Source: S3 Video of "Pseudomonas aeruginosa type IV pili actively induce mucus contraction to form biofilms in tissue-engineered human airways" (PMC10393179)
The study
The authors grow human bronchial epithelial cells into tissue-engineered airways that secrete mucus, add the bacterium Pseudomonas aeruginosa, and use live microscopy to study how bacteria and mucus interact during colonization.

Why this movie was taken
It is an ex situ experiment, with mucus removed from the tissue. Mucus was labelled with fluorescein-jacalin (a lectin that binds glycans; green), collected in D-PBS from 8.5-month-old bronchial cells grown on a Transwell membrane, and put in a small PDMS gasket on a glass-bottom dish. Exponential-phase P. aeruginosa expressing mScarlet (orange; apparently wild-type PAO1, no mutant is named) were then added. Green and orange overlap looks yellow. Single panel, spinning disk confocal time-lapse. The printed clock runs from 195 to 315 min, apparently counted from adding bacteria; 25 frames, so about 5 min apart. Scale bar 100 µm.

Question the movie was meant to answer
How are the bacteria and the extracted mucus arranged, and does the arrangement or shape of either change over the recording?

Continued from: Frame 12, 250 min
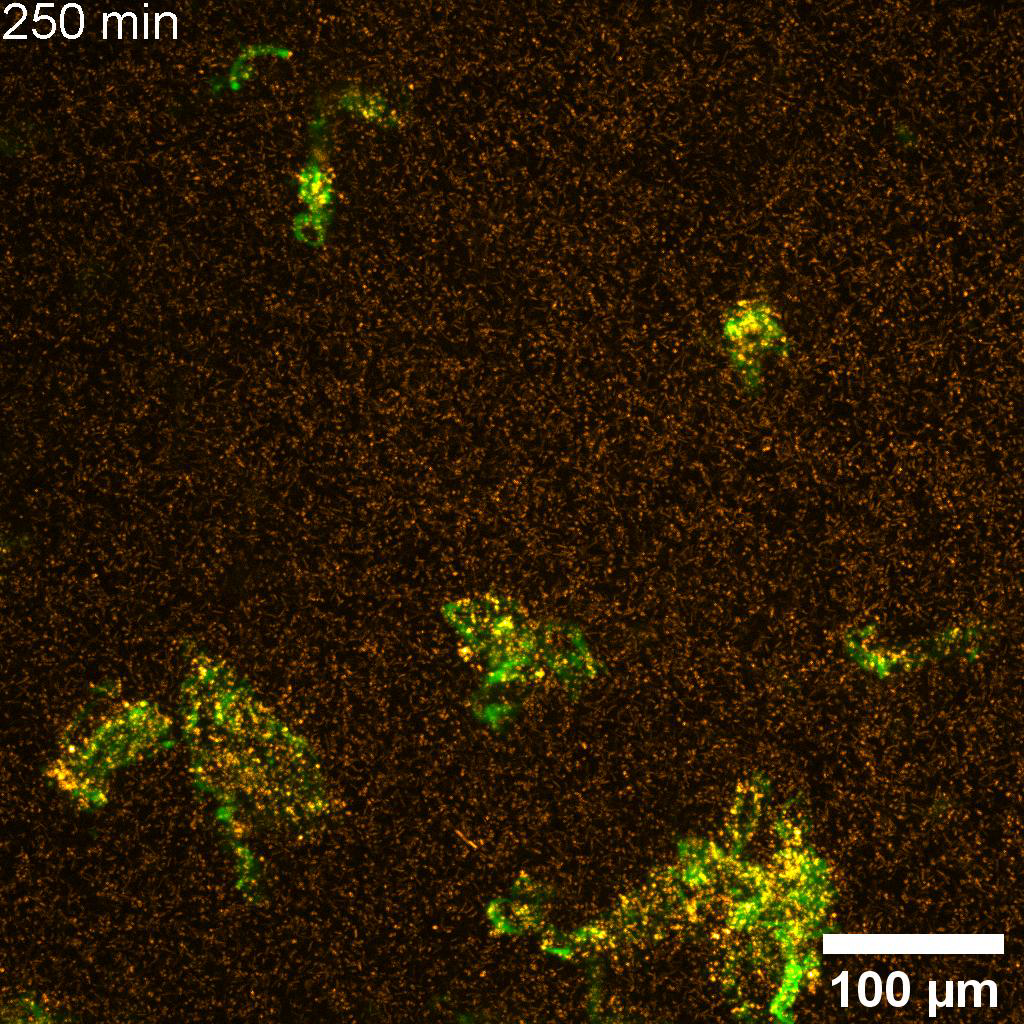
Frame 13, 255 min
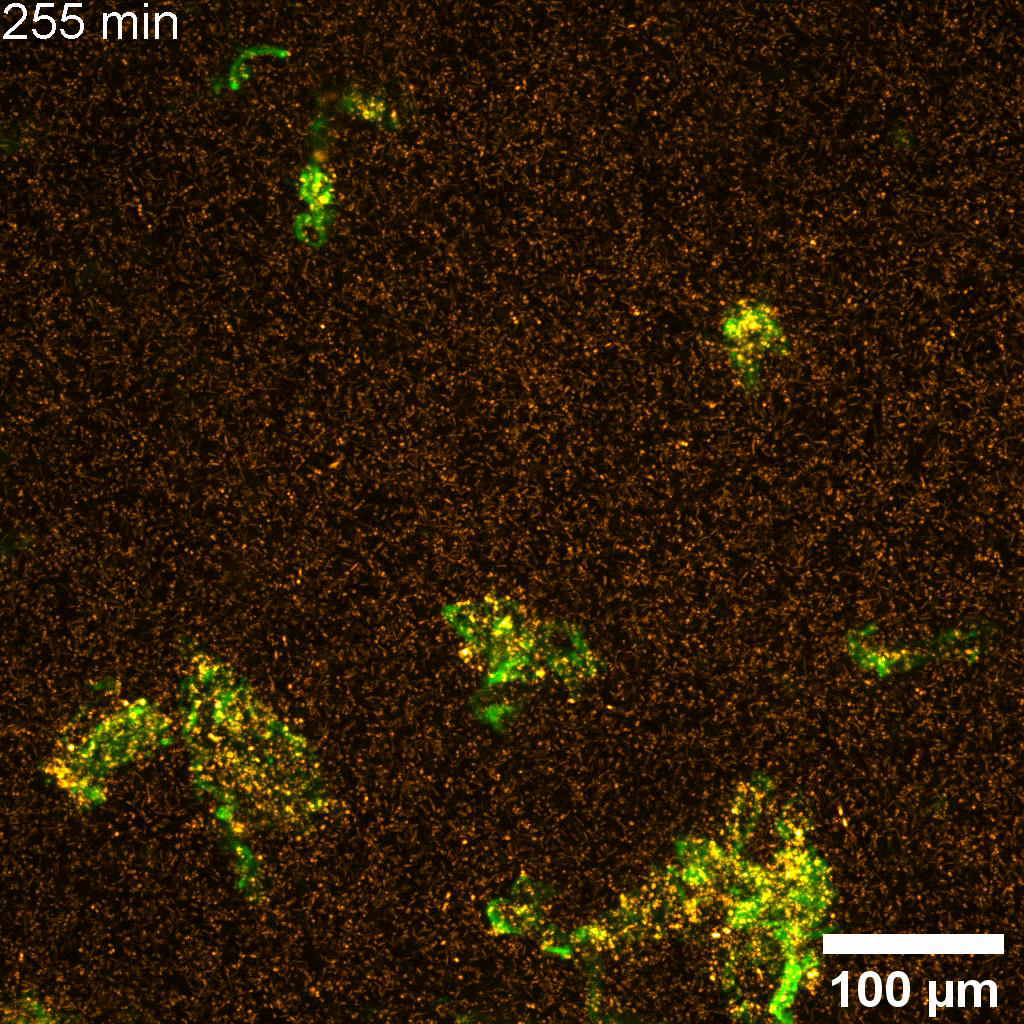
The mucus gel keeps its form for another interval. The narrow tail below the broad sheet stays within about 1 µm of its recovered 250 min position and keeps its length, so its bend at 245 min was brief and left no lasting deformation. The large mass's side arm also pauses, holding the swung position it reached at 250 min. The compact clump keeps its outer width, again without compaction.

The broad sheet regains the jacalin and mScarlet signal that dimmed at 250 min, so that loss was probably optical rather than detachment or digestion.

The fluid population keeps turning over. The straight mScarlet streak seen at 250 min is gone, while other short, bright rods or small groups appear in open fluid without clear jacalin signal. They are probably elongated cells, dividing pairs or small aggregates passing through the focal plane. Rods across the open fluid also look somewhat more distinct, so a slight focus change could contribute, and this is not good evidence of growth. The bacterial group on the central fragment's left edge still holds its place.

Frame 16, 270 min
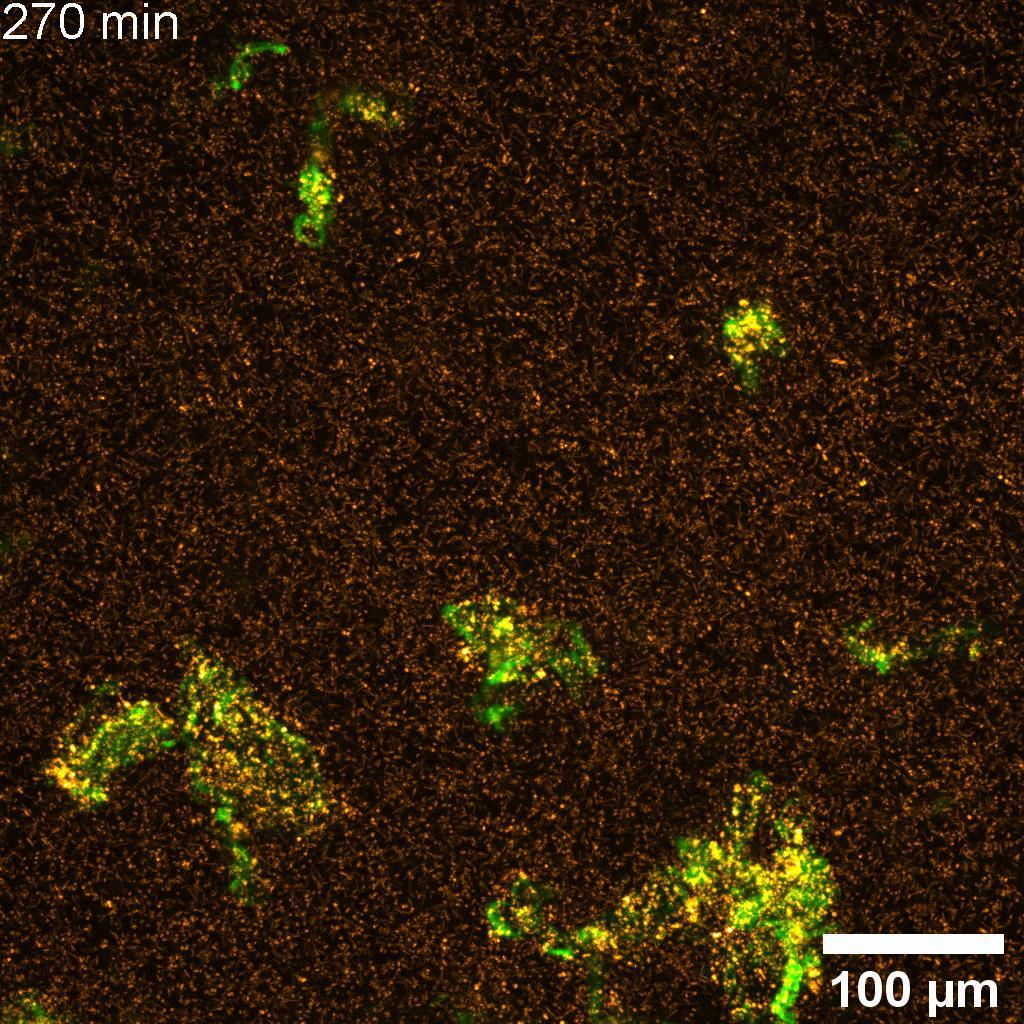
The mucus still bears its bacterial load without net contraction, now 75 minutes into the recording. The large mass, paired sheets and central fragment keep their extent and spacing through 270 min, and the compact clump keeps its width and length. The narrow tail moves only a few micrometres at its free end and does not shorten, so passive flexing still explains it best. The far end of the right-hand strand looks thinner and patchier, but its signal fluctuates over the interval while the strand's span stays constant, so focus or tilt is likelier than digestion.

Bright groups and elongated rods, including one beside the compact clump, are new in the open fluid and absent at 255 min, whereas the mucus-bound puncta largely persist. The free rods neither obviously thin out nor thicken. Any growth is therefore probably slow, perhaps because D-PBS supplies little carbon, although a field this crowded could hide modest changes.

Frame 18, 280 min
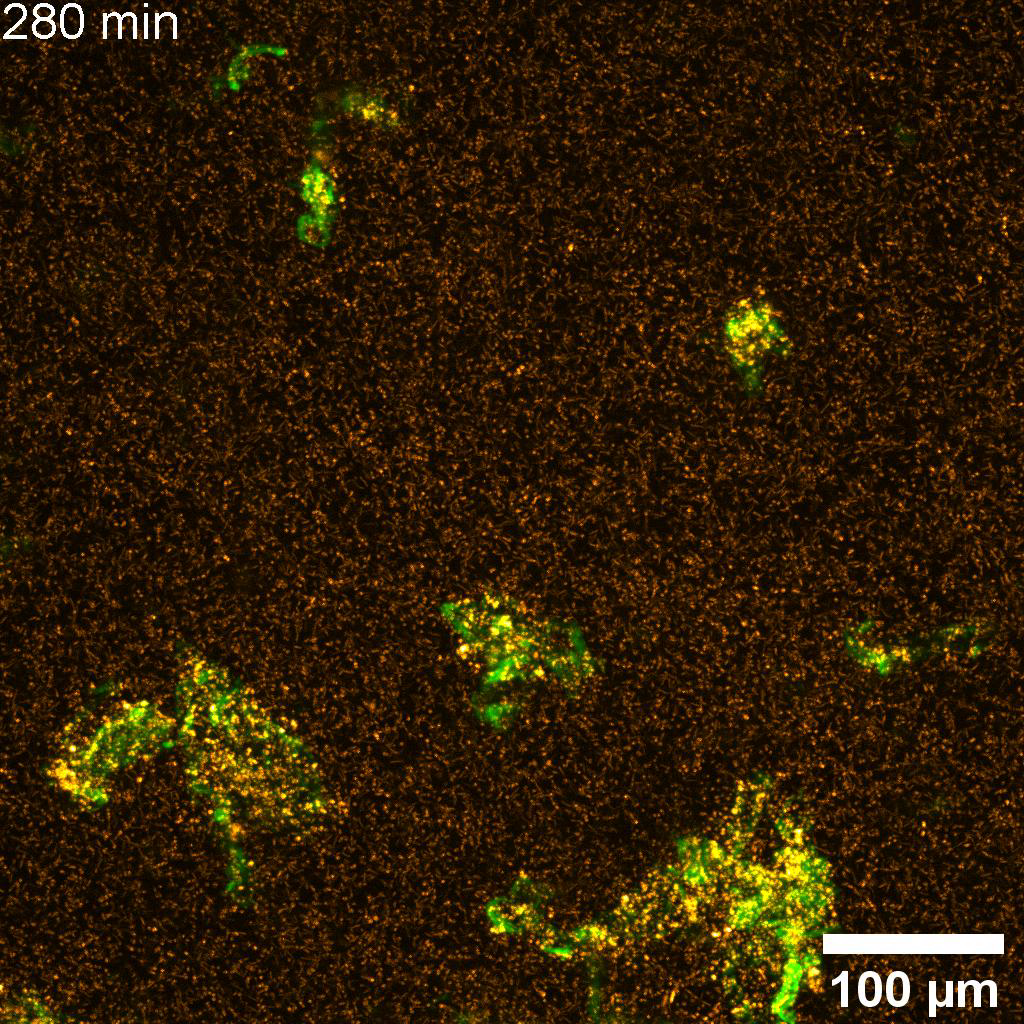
The mucus gel still keeps its overall size under bacterial load, with no net contraction by 280 min. The central fragment, large mass and compact clump hold their extent. The broad sheet, however, has begun to shift slowly: its upper part lies about 2 µm closer to the neighbouring sheet than at 255 min, more than its far edge has moved. The sheet is therefore being slightly stretched or relaxing, not contracting. Its tail moves a further 2 µm or so at the free end without shortening, which still fits passive flexing.

The far end of the right-hand strand, patchy at 270 min, again shows a jacalin-labelled curve studded with bacteria. Digested mucus would not re-form, so this supports tilt or focus over enzymatic loss there.

On the upper prongs of the large mass and on the broad sheet, mScarlet puncta look slightly brighter relative to jacalin, by only a few percent since 270 min and without a rise in puncta number. That is too little to show recruitment; a different focal layer or fluorescein bleaching could do the same.

The bright group beside the compact clump has left the open fluid, whereas the one on the central fragment's left edge remains, consistent with retention by mucus.

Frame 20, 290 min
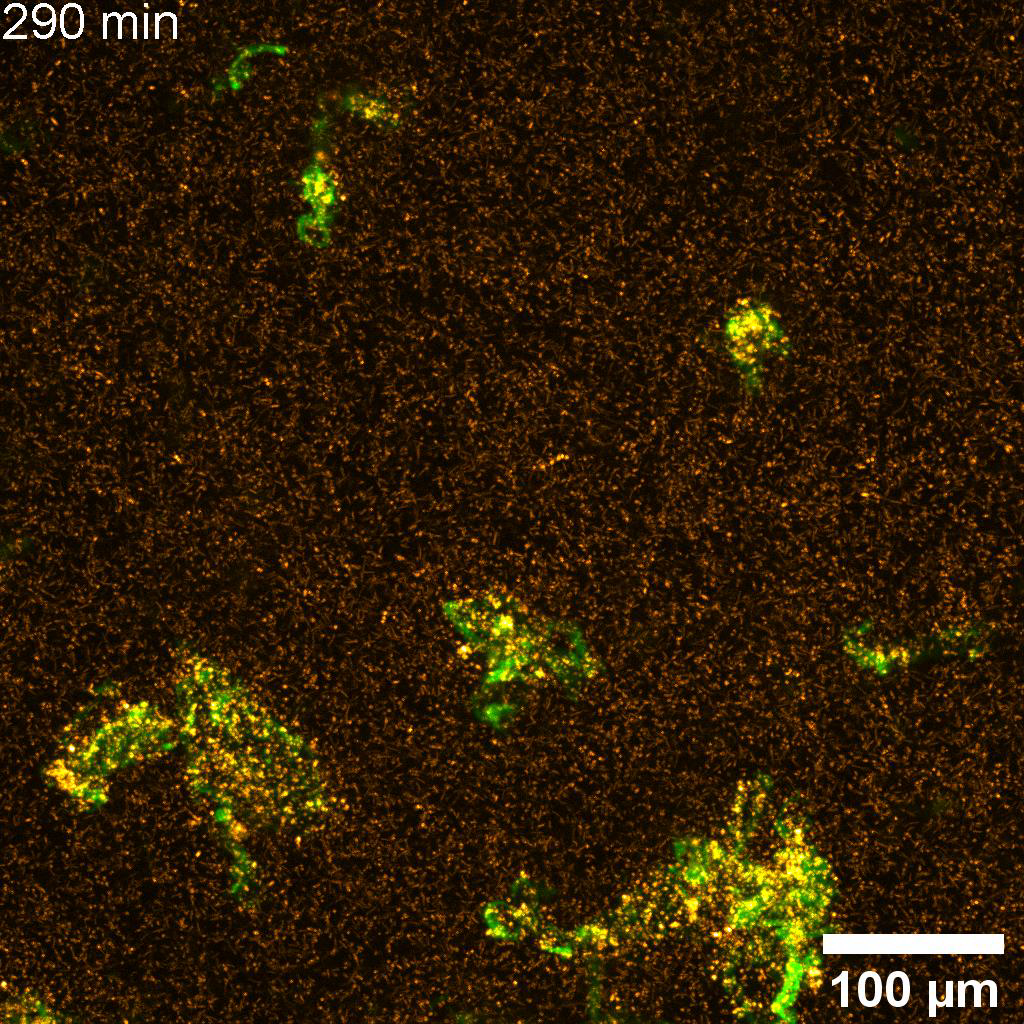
The mucus gel still shows no net contraction or dissolution at 290 min: the sheets, large mass, compact clump and right-hand strand keep their extent. In the central fragment, the right lobe shows a jacalin-labelled loop around a darker centre. A similar dark centre was visible at 240 and 255 min and the lobe's outer edge has not moved, so this is a fold passing in and out of view rather than bacteria opening a hole.

On the large mass's prongs, mScarlet relative to jacalin stays about where it was at 280 min, neither growing nor reversing. On the broad sheet's tail, the bright bacterial group near the base, held there since the first frame, is now about a sixth brighter than at 280 min. Cells may be joining or dividing within it, or it may lie better in focus; this needs to persist. Its stable place on the mucus supports retention by the gel, as does the group on the central fragment's left edge.

In open fluid, a row of bright rods roughly 15–20 µm long appears only at 290 min without jacalin. It could be a transient chain or aggregate, or one swimming cell recorded several times if each frame combines exposures.

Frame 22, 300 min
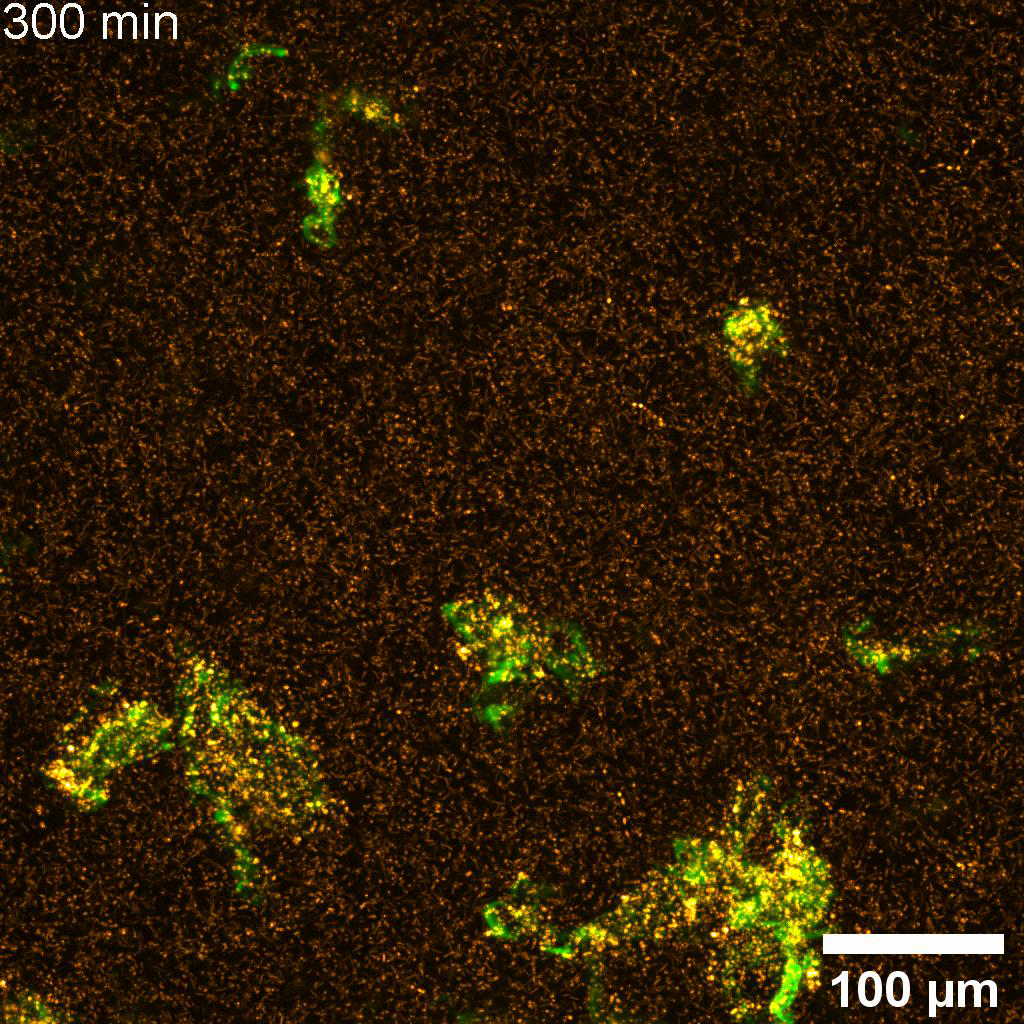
The mucus gel keeps its size through 300 min, so its bacterial load still causes no net contraction or dissolution. Two loosely held pieces move. The lower part of the hanging upper-left strand, which ends in a small loop, has swung sideways by about 3 µm since 290 min while its upper arm moves less than 1 µm. Over the same ten minutes the free end of the broad sheet's tail moves nearly 3 µm the same way, back toward its original place. Two separate strands moving in one direction suggests a shared push from the fluid rather than independent pulling by bacteria on each, although weak pulling cannot be excluded.

The bacterial group near the base of the tail stays in place, bright as at 290 min, which supports retention there.

In open fluid, the bright row seen at 290 min has gone. Another appears elsewhere at 295 min, and by 300 min there are short dotted rows at new sites, including one below the compact clump, all without visible jacalin. They may be drifting chains. Alternatively, if each frame combines several exposures, a swimming cell caught repeatedly would leave such a dotted trail.

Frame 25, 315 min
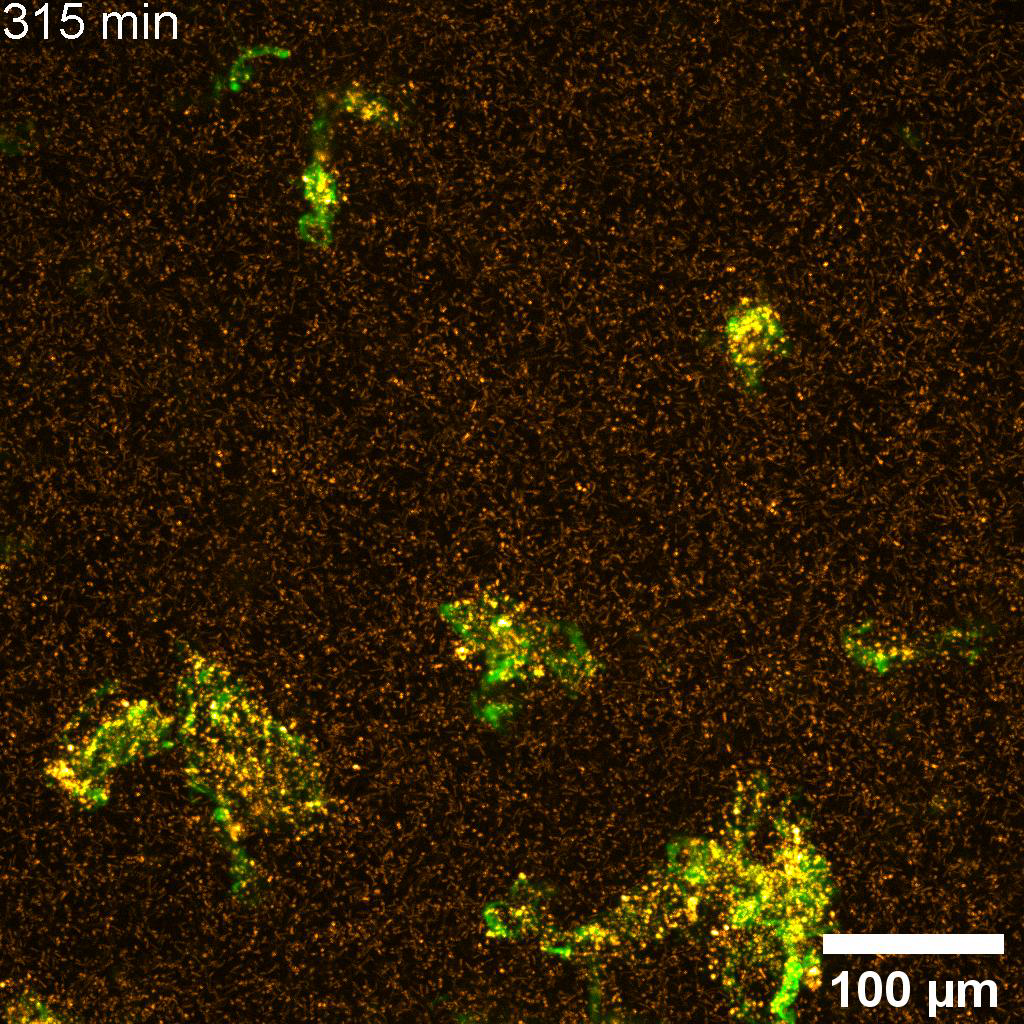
The mucus gel finishes the recording without net contraction or dissolution. The central fragment and compact clump keep their extent, and the large mass and broad sheet change by only about 3%, in opposite directions. The hanging upper-left strand swings back about 2–3 µm by 305 min and then nearly stops. The broad sheet's tail reaches its original line at 305 min, then bends away again by about 5 µm. Both fit passive flexing. The right-hand strand becomes patchy in its middle again, but it recovered from a similar loss after 270 min, so focus or tilt remains likelier than digestion.

The bacterial groups at the tail's base and on the central fragment's left edge persist, while the dotted rows in the fluid vanish within five minutes. The mucus therefore probably retains cells, and the fluid population keeps turning over.

In a companion recording from this study, wild-type *P. aeruginosa* shrinks mucus on living tissue, but filming there starts about 6 h after inoculation. Here, at just over 5 h, contraction may simply not have begun. It may instead have finished before 195 min, or been blocked by glass anchoring or stiff mucus. Without later frames or a bacteria-free control, this movie cannot distinguish these.

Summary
Airway mucus is a gel of glycosylated mucins. Off the tissue, with no cilia or secretion, only bacteria, fluid motion or the gel itself can reshape it. At 195 min the jacalin-labelled mucus already forms separate strands, sheets and clumps carrying dense but uneven *P. aeruginosa*, in fluid crowded with single rods. The fragments then keep their extent through 315 min; the compact clump stays about 35 µm wide and the central fragment about 90 µm. Loosely held parts move by micrometres. The broad sheet's tail bends about 5 µm at 245 min, springs back by 250 min and keeps swaying; the small hanging loop swings about 3 µm by 300 min and mostly returns by 305 min. The large mass's side arm swings about 6 µm in the first hour and only partly returns. Reversal and lack of lasting shortening suggest passive flexing, although weak pulling is not excluded. Patchiness in the right-hand strand reverses between 270 and 280 min, arguing against digestion there. Bacterial groups on the central fragment and at the tail's base hold their places from first frame to last, while the pattern of free rods is new in every frame. The gel therefore probably retains cells while the free population turns over.

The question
The movie answers this partly. The arrangement is clear in every frame: bacteria concentrate on discontinuous mucus fragments and also fill the fluid between them. Over these two hours neither component reorganizes on a large scale. Comparing 195, 255 and 315 min, the main fragments change area by about 3% or less, some up and some down, with no merging or dissolution. In a companion recording of wild-type bacteria on living tissue, from about 6 h after inoculation, one mucus mass loses roughly 14% of its area in 50 min. Here bound bacteria form no large new aggregates, and any gain in their number is uncertain. The movie cannot show whether remodelling finished before 195 min, had not yet begun at 315 min, or was prevented by the gel or glass. There is no bacteria-free control or pilus mutant here, and contraction through depth would be missed.

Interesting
1. The thin curved strand stays nearly bare from 195 to 315 min although rods surround it. Its glycans or mesh may resist adhesion or entry. The sparseness is clear; the cause is a guess. Test with several lectins, MUC5AC and MUC5B antibodies, and inert bacterium-sized beads.

2. Bacterial signal above the surrounding fluid rises by about 10–25% on the broad sheet, its tail and the hanging strand by 315 min, while the large mass as a whole barely changes. Bright puncta do not become more numerous, so existing groups may be growing or gathering cells. Jacalin falls by about 10–20% meanwhile, so bleaching and focus matter; confidence is low. Test with z-stacks, cell counts and a bleaching control.

3. The broad sheet's upper edge moves about 3 µm toward its neighbour, mostly between 255 and 285 min, while its far edge moves only about 1 µm. The sheet may be relaxing, swelling or being pulled locally. I am moderately sure of the shift and unsure of its cause. Test by tracking embedded beads without bacteria, with wild type, and with pilus-less, retraction-deficient or hyperpiliated mutants.

